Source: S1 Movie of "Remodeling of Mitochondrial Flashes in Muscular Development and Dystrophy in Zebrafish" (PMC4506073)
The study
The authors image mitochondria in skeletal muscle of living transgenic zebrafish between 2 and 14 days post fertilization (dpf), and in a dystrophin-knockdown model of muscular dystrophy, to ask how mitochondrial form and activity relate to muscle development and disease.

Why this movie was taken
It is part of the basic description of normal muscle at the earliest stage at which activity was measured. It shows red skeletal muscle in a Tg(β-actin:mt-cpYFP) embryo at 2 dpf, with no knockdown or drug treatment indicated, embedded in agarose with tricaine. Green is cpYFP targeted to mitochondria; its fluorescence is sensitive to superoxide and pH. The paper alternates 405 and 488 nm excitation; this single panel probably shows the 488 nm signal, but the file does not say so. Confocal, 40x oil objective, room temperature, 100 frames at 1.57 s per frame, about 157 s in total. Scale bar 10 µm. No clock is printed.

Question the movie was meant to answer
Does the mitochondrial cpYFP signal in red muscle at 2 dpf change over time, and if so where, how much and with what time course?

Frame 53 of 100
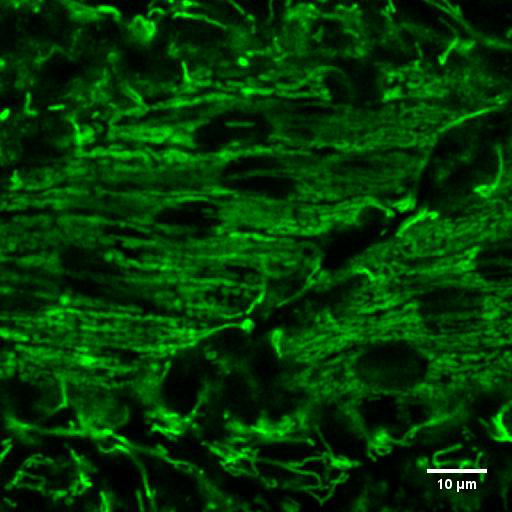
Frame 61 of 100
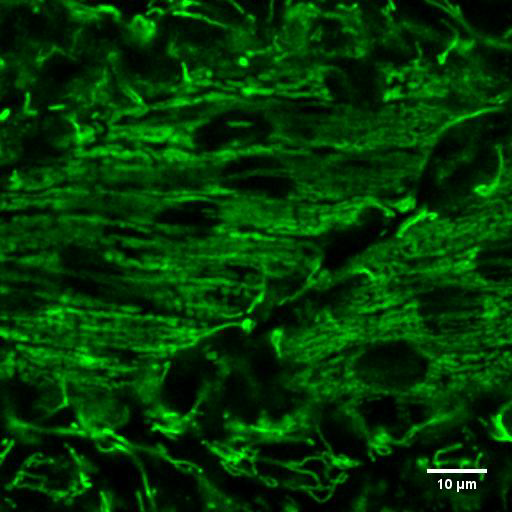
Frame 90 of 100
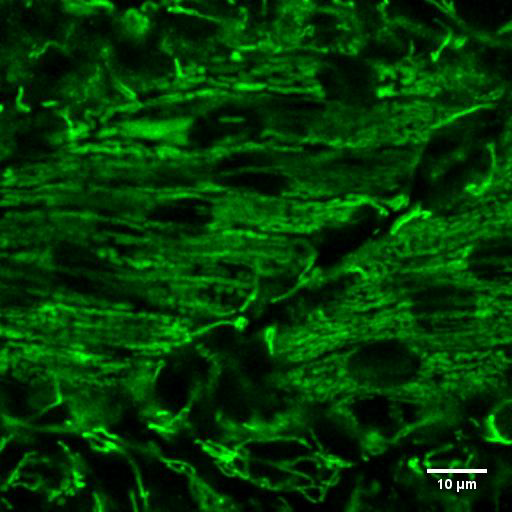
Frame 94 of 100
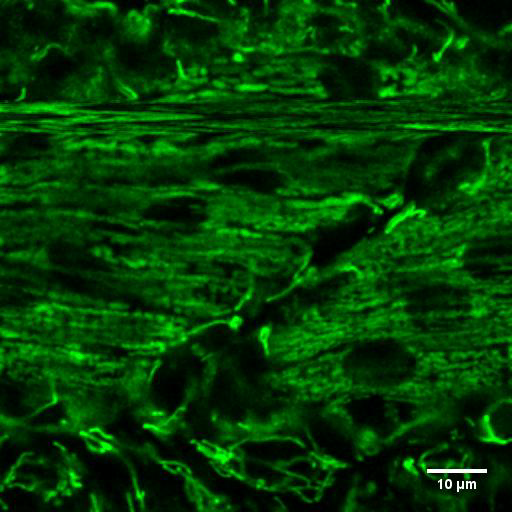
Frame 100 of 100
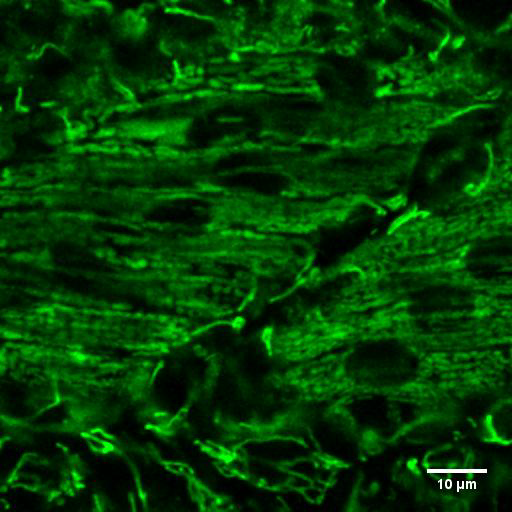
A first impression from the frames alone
After the large flash one fibre settles into a lasting dimmer mitochondrial state. Seen: after the event of frames 33-42 this fibre end does not return to baseline. It is 20-25% dimmer by about 70 s and about a third dimmer at the end, with a faint fine meshwork, while neighbouring fibres stay near level. The same fibre also dims by about 10% beyond its nucleus, where no clear rise was seen. Established: mt-cpYFP dims with matrix acidification, and usual flashes recover. Inference: the event may have moved the fibre's mitochondria to a new state (depolarized, more acidic or less respiring), or a fibre-wide signal may underlie both changes. Sensor loss or a small depth change within this fibre remains possible.

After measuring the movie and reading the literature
Muscle fibre stays dim after a mitochondrial flash
After a large mitochondrial flash at one end of a muscle fibre in a live zebrafish embryo, the mitochondrial sensor there drops about a third below its starting level and does not recover in the recording, as the authors already report; a weaker drop beyond the nucleus, seen once, is not in their paper.

What cannot be tested comes first. The cause of the dimming, its permanence, and whether the drop beyond the nucleus is sensor signal or a small depth change all need data that are not in this file: 405 nm along the whole fibre, a z-stack, a potential dye, a longer record.

The observation itself is right. One fibre end flashes to 1.20 of baseline at frame 38, crosses baseline by frame 40, is 0.72 at frame 50, about 0.69 from frame 60 and 0.66 at frame 100, while adjacent fibres stay within about 7% at frame 50. Mitochondria round up in the flash, and a faint mesh remains.

This is the paper's own result. Fig 2C boxes the tip of this fibre end: 488 nm ends below baseline, 405 nm does not, and the ratio stays low. The text describes a long undershoot that did not recover, says that the vast majority of events here have one, and proposes acidification as a hypothesis. So 'usual flashes recover' fails at this stage. By my count 4 of 5 large events in this movie undershoot, against 0 of 7 in the 8 dpf movie, as the paper states. Counting small, partly drift-affected detections, only 6 of 19 do.

One part is unreported. Beyond the nucleus the signal is flat during the flash (0.995) and 0.88 by frames 43-47, roughly simultaneous with the collapse of the flash. Bright and dark pixels scale alike, with no measurable movement. That suggests mitochondria sharing a change along the fibre.

Several measurements speak against making much of it. It appears in 1 of 5 large events; the other four give no distinct step. At x109-159 the rows above dim nearly as much (0.919 against 0.899). Normalised to tissue below, x90-150 is back to 0.97-1.04 by frames 70-77, so only parts of the far fibre stay low. One stretch was fading before the event, and the fibre above brightens by 3-6% at the same frame, as a slight tilt could produce.

The nearest other work opened is on adult mouse fibres, where depolarization after a flash may not recover and some depolarizations occur without flashes (PMC2946926).

Anyone remeasuring this file should exclude frames 62, 67, 79 and 89, which jump back towards the frame-1 view, and be wary after frame 81, when twitches begin. The authors' own 405 nm channel beyond the nucleus would decide: a ratio step means a shared signal; both channels falling means movement.

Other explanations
1) Depth change or tilt. At the fibre end about 3%: 405 nm holds up at the boxed tip, nucleus area stays 1284-1395 px and shift is 0.1 px or less. Beyond the nucleus about 40%: the fibre above brightens 3-6% at frame 39, rows above dim at x109-159, no 405 trace or z-stack; uniform scaling and unchanged pattern speak against it but do not exclude it.
2) Bleaching or sensor loss. About 2% at the fibre end: abrupt, one fibre, 405 nm kept. Slow local fading contributes to the far region (x90-120 falls before the event).
3) Swelling that redistributes sensor. Rods round up at frames 36-38, then a faint mesh; the paper notes swelling. But the 405-normalised ratio still undershoots. About 10% as sole cause of the raw dimming.
4) Depolarization. Compatible; in mouse fibres it can fail to recover after a flash. Not measured here.
5) Repeated frames or display scaling. Neighbours stay level and the odd frames are excluded. Below 1%.

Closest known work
PMC4506073 (source, opened): same movie and event site, same non-recovering undershoot with 405 nm control. Left as new: only the dimming beyond the nucleus (1 event).
PMC2946926 (passages opened): nearest other paper. Adult mouse fibres; flash-linked depolarizations can be long lasting without recovery in the record, and some depolarizations have no flash. Differs: potential dye and pericam sensor, adult, small units beside quiescent mitochondria.
PMC3981180 (passages opened): HeLa pH flashes spread along connected mitochondria, occasionally over the whole network in DRP1-K38A cells. Differs: alkaline transients; no lasting remote dimming in the passages read.
PMC5331265 (passages opened): matrix alkalinization during potential drops; no undershoot in the passages returned.
PMC2813265, PMC7519669 (abstracts only): models of network-wide depolarization in stressed heart cells.

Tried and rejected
Drift or focus as cause of the fibre-end loss. A travelling wave from the flash: none at 1.57 s per frame. Remote dimming after the other four large flashes: same-row strips 0.947 or higher, not distinct from rows above and below; at frame 27 the flash site overlaps the later large event, so that one is a weak test. An apparently fibre-wide rise at frame 52 was two local spots at the poles of this fibre's nucleus. The first loose event detector was drift-contaminated and replaced. My first wording that the far region 'stays low' was withdrawn: it does so only at some positions. Not possible here: 405 nm trace beyond the nucleus, z-stack, potential dye, longer record.

